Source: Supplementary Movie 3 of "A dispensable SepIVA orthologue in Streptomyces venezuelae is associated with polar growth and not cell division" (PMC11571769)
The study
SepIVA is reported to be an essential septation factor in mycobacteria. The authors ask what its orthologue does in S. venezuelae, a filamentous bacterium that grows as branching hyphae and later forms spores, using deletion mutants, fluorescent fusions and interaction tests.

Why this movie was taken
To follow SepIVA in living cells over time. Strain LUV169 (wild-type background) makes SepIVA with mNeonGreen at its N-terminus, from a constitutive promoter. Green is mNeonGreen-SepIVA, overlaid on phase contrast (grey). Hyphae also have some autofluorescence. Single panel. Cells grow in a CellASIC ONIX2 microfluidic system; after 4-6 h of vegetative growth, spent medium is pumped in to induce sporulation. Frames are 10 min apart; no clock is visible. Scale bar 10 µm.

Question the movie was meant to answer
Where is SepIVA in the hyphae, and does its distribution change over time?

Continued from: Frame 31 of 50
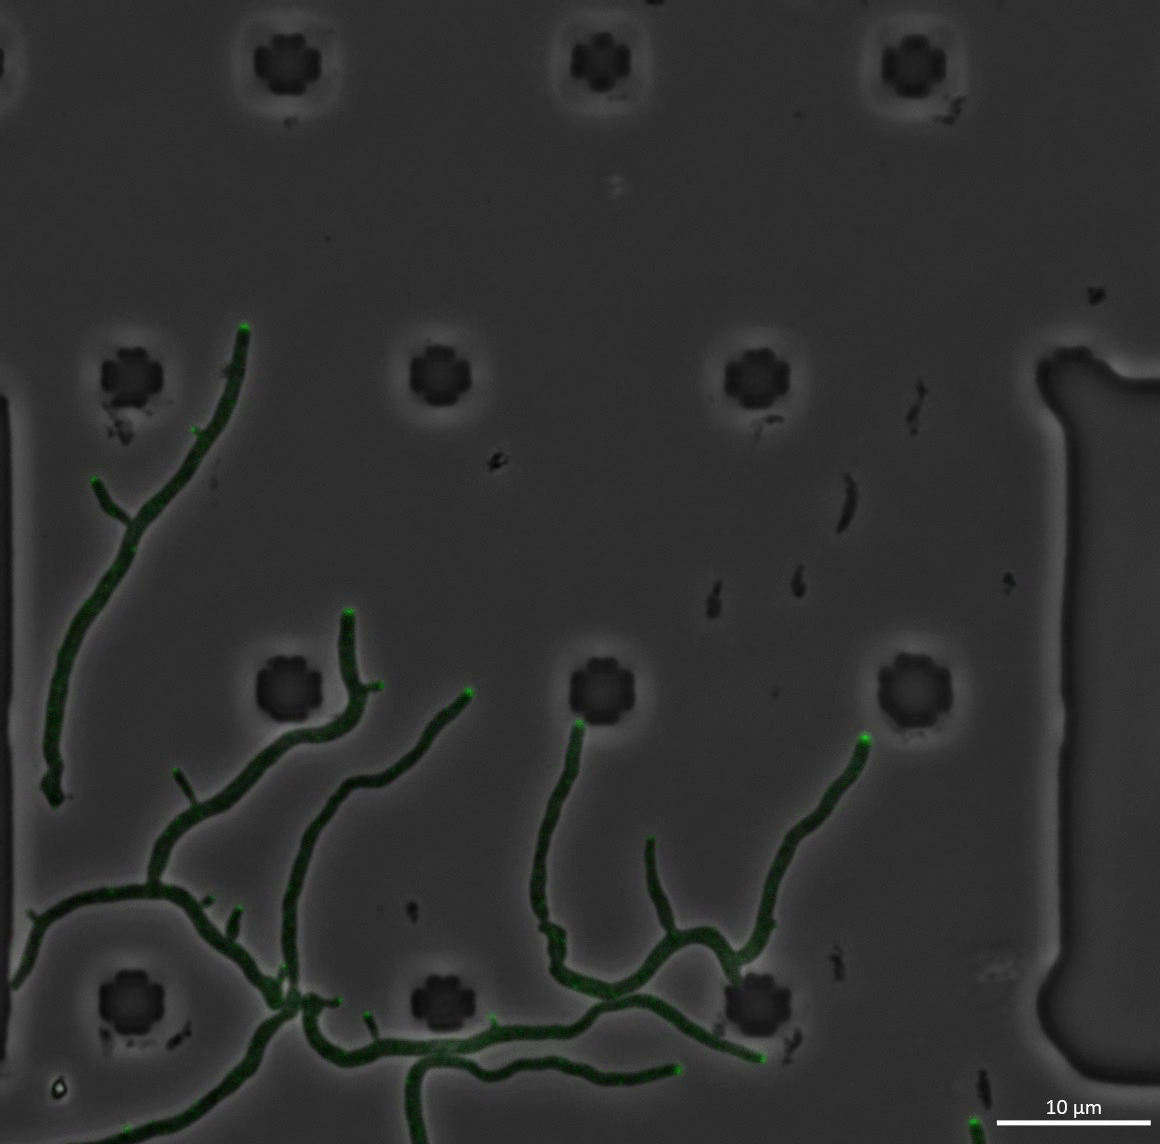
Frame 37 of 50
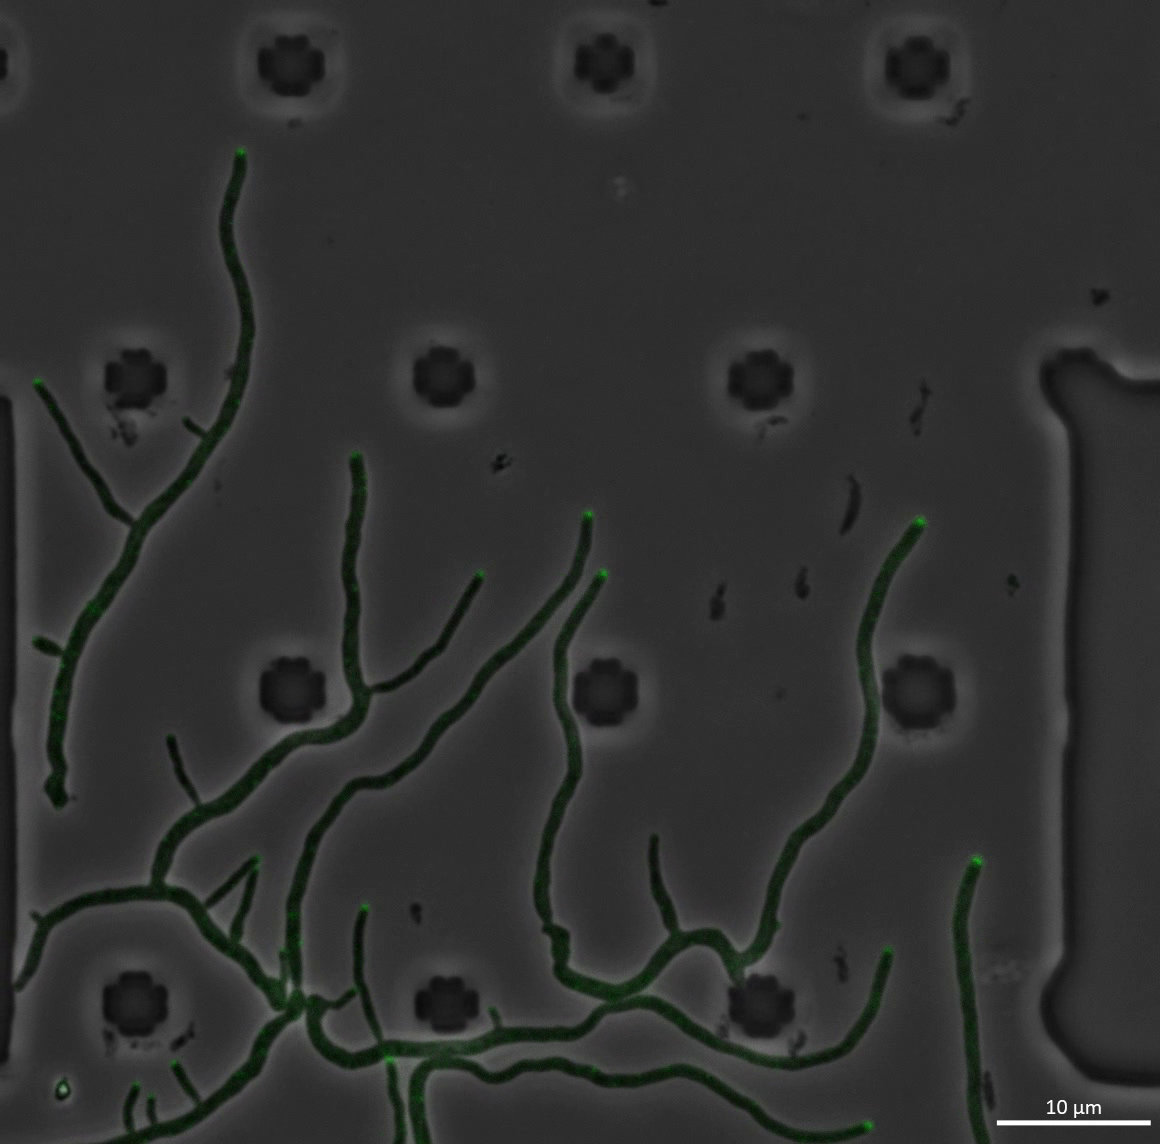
The colony is now sorting its SepIVA-marked poles into those that grow fast and those that stop. Most main tips advance about 10-15 µm in this half hour, one on the far side about 17 µm, and all keep a bright focus. The upper arm's bud becomes a branch of about 10 µm, and a focus on the lower arm has given a branch of about 3 µm.

Other poles fail. The lone germling's flank stub has barely lengthened and has lost its bright focus. At the cluster's centre, a short stub runs into a neighbouring branch, stops, and its focus fades. The curved germling's middle branch makes one last advance of about 0.2 µm and stops; by then its tip signal is no brighter than its shaft. Its focus had been dimming while extension was still steady, so SepIVA decline here leads the arrest instead of following it. Competition among poles for polar protein or wall precursors is one possible cause, and loss of the whole polar complex, DivIVA included, would look the same.

At about three hours no septal ladder is visible, so any spent-medium response has not yet stopped tip growth.

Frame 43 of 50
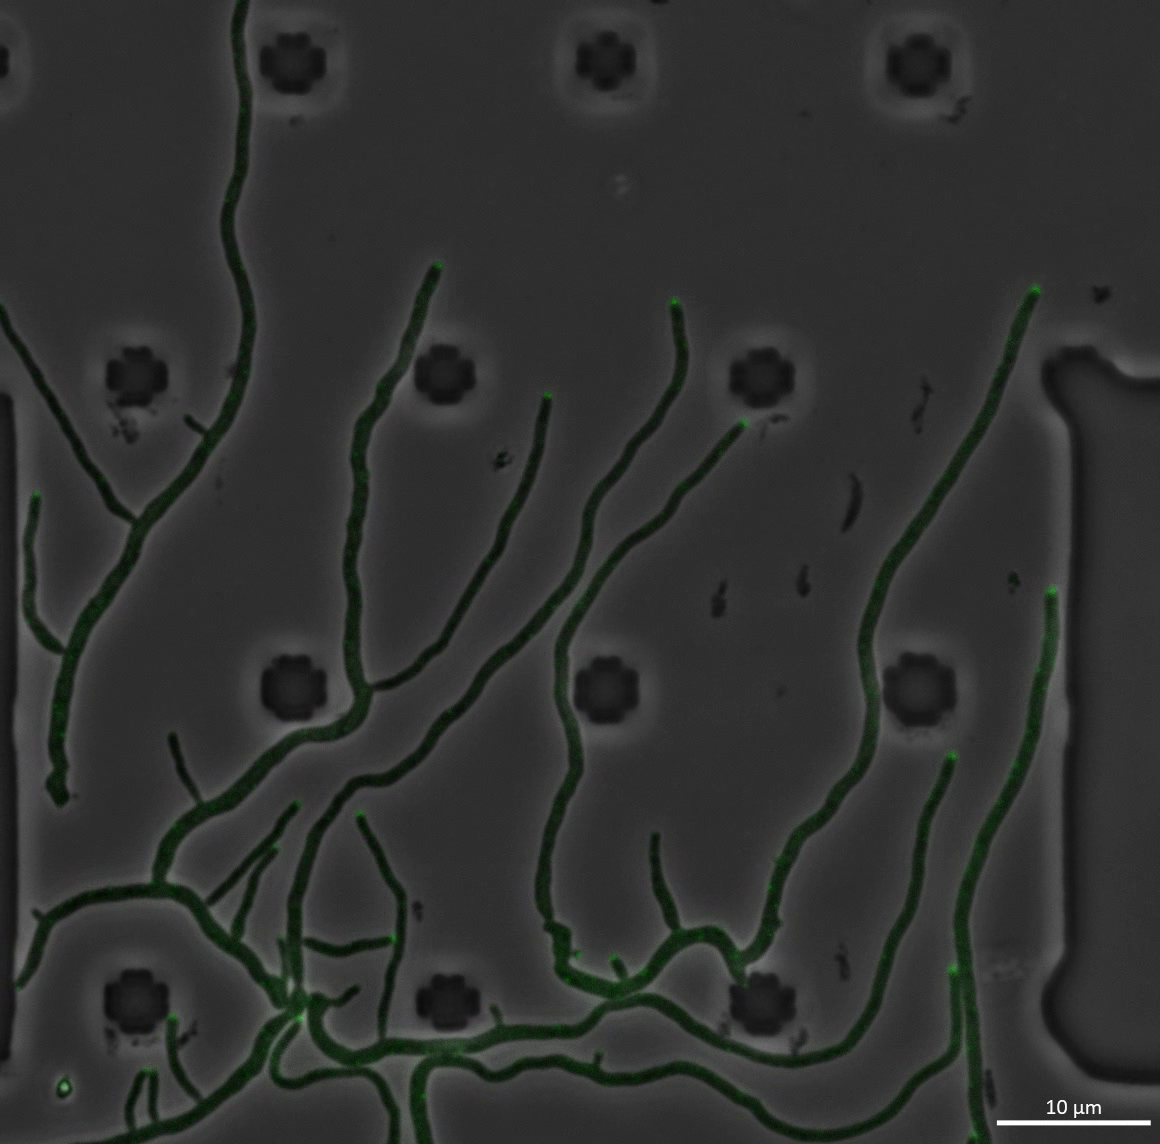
The colony is still in vigorous tip growth, with SepIVA concentrated at its active poles. Main tips still in view advance about 12-18 µm in this half hour.

The small stub near the lone germling's spore end extends to roughly 10 µm with a focus at its tip, so a short pole is not necessarily a failed one. That germling's other stub and the curved germling's middle branch remain static without a strong focus, while two new SepIVA-capped buds appear near the latter germling's spore end.

Near the cluster's centre, a new branch grows into its neighbour, which bows by about 2 µm. The growing tip probably pushes it, using turgor with wall extension, and its focus persists on contact. Two other hyphae that meet a neighbour turn and keep extending with their foci, so a pole that can redirect its growth holds on to SepIVA.

No septal ladder is visible about three and a half hours in, so sporulation septation is not yet evident.

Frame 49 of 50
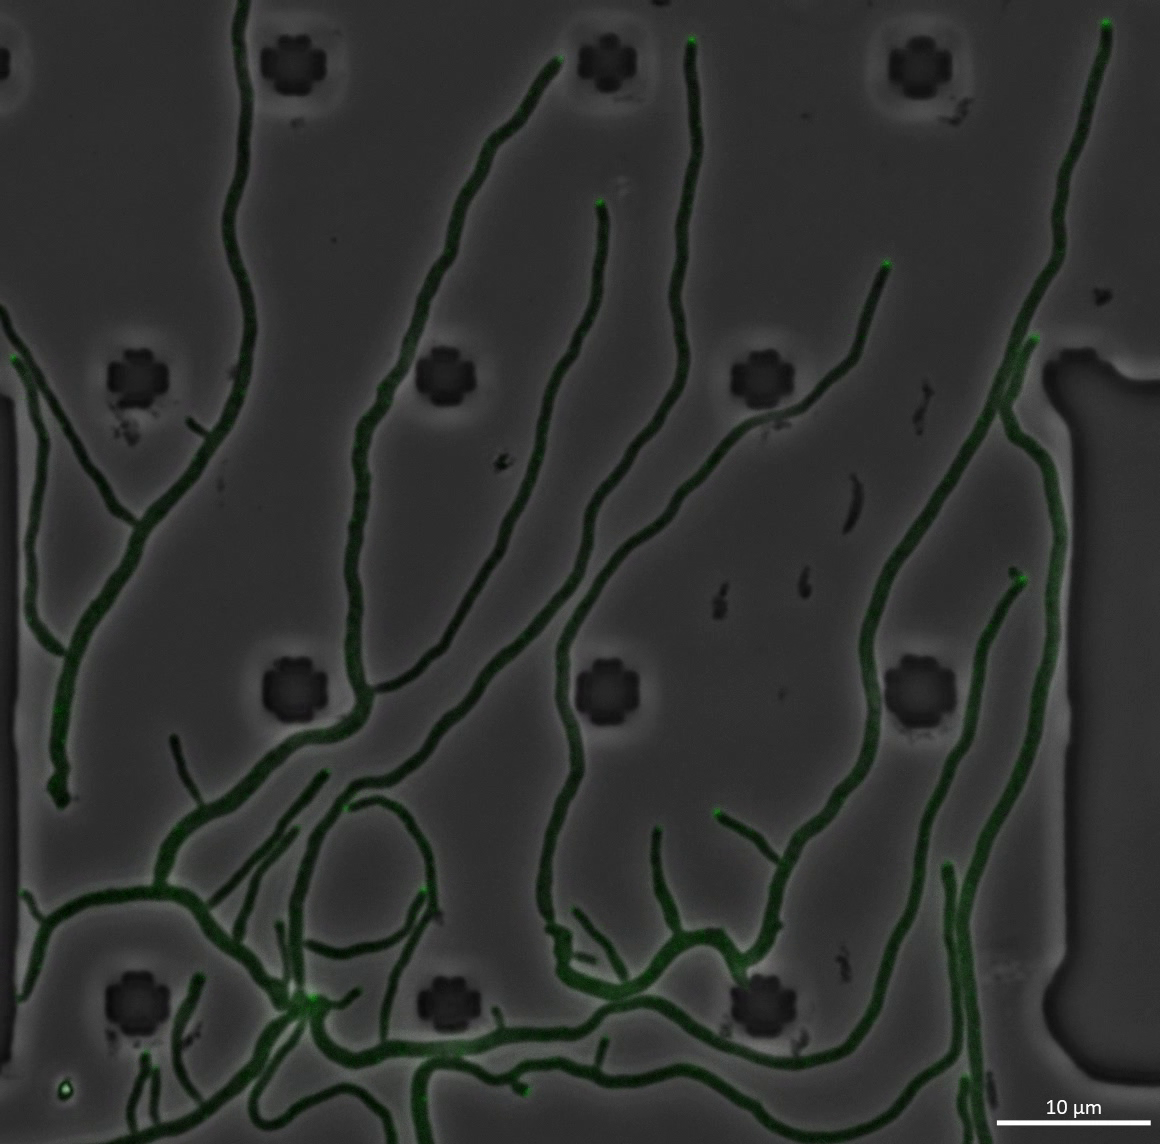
The colony is still growing vegetatively about four hours in, and SepIVA remains at the poles that extend. Most long hyphae advance about 12-18 µm in this half hour with a compact tip focus. The curved germling has made a new side branch of about 5 µm, capped by SepIVA, far behind its leading tip.

Contact gives the clearest test. The hypha along the chamber wall runs into the curved germling's hypha, turns sharply and follows it for about 4-5 µm, keeping its focus. Two hyphae near the cluster's centre have their tips held and buckle instead. The branch that had been bowed presses its tip against another hypha while its shaft curves into a wide arc, helped by the branch pushing beside it. Another hypha has driven its tip in among the old spore bodies, where it moves under 1 µm per image while the shaft behind swells into a loop. Both shafts are still lengthening, and both tips keep a focus; the one among the spore bodies is among the brightest in the colony, partly because signal from neighbouring cells overlaps it. A tip need not move forward to keep SepIVA, then, if its hypha is still extending.

Some old stubs, including the curved germling's middle branch, stay static without a strong focus. No septal ladder appears, so the movie so far supports a polar SepIVA pattern but cannot show where SepIVA goes during sporulation septation.

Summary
*Streptomyces venezuelae* grows by adding wall at hyphal tips, and mNeonGreen-SepIVA marks most poles that are extending. Other work places DivIVA at such tips, so SepIVA probably sits in or near that machinery. The file repeats each image, so its 50 frames hold 24 different images; at the legend's 10 min per image they span about 4 h. At the start, germ tubes carry one focus at each free tip. Within the first hour, tip foci split, leaving daughters on the flank, and foci form at spore ends; several lead branches by 1.5 h. At about that time, a germling blocked by a pillar loses its pillar-side focus and extends from the SepIVA-marked side branch instead. Main tips speed up from roughly 5-10 µm per hour to about 15 by 2 h and 25-35 in the last hour, while total visible hyphal length doubles about every 50-60 min, probably because a growing mycelium supplies more material to its leading tips. From about 2.5 h, many branches form behind the tips, and some stop and lose signal while others lengthen. Tip growth continues to the end, without visible sporulation septa.

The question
The movie answers partly. SepIVA concentrates at growing tips from young germ tubes (frame 1) through vegetative growth (frames 25, 37 and 49). Its distribution changes with polarity: foci split from tips or appear where branches later emerge (frames 5-15 and 29-31) and disappear at poles that stop (frames 17, 25 and 33). I saw no cross-bands. In the companion FtsZ-YPet movie, by contrast, isolated bands cross young hyphae of similar size, so a SepIVA band of that contrast should have been seen in the uncrowded early hyphae; weaker or brief septal signal cannot be excluded. The FtsZ movie forms its ladders only after about 55-60 frames, later than this file ends, so SepIVA during sporulation remains untested. Constitutive expression of the fusion, presumably alongside native SepIVA, and autofluorescence also limit conclusions about faint signal along hyphae.

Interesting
1. SepIVA foci split at tips and precede visible branches, as on the curved germling (frames 7-15). DivIVA foci behave this way in *Streptomyces* (PMC3297577), so SepIVA may help establish poles or simply ride on a DivIVA cluster. The order relative to outgrowth is fairly certain, but causation is not. Two-colour imaging with DivIVA, plus branching in a *sepIVA* deletion, would test this.

2. Tips that touch obstacles but keep extending retain SepIVA, even when the tip itself is held and the shaft buckles (frames 45-49). Tips that stopped at a pillar, at the chamber wall and against a neighbouring branch lost theirs. Growth state therefore matters more than contact. Confidence is moderate, because only three such cases were followed and two lie at dark structures. Designed barriers, wall-synthesis inhibitors and an *afsK* mutant would help separate the triggers.

3. The curved germling's middle branch stops without an obvious obstacle, and its focus dims over about 30 min before extension ends (frames 25-33). Loss of the polar complex may stop the pole, or both may follow from a shortage of DivIVA or precursors, or from a septum isolating the branch. The order is clear for this one branch, its cause is a guess. Fluorescent D-amino acids, a septum marker and quantified foci across many branches could distinguish these.

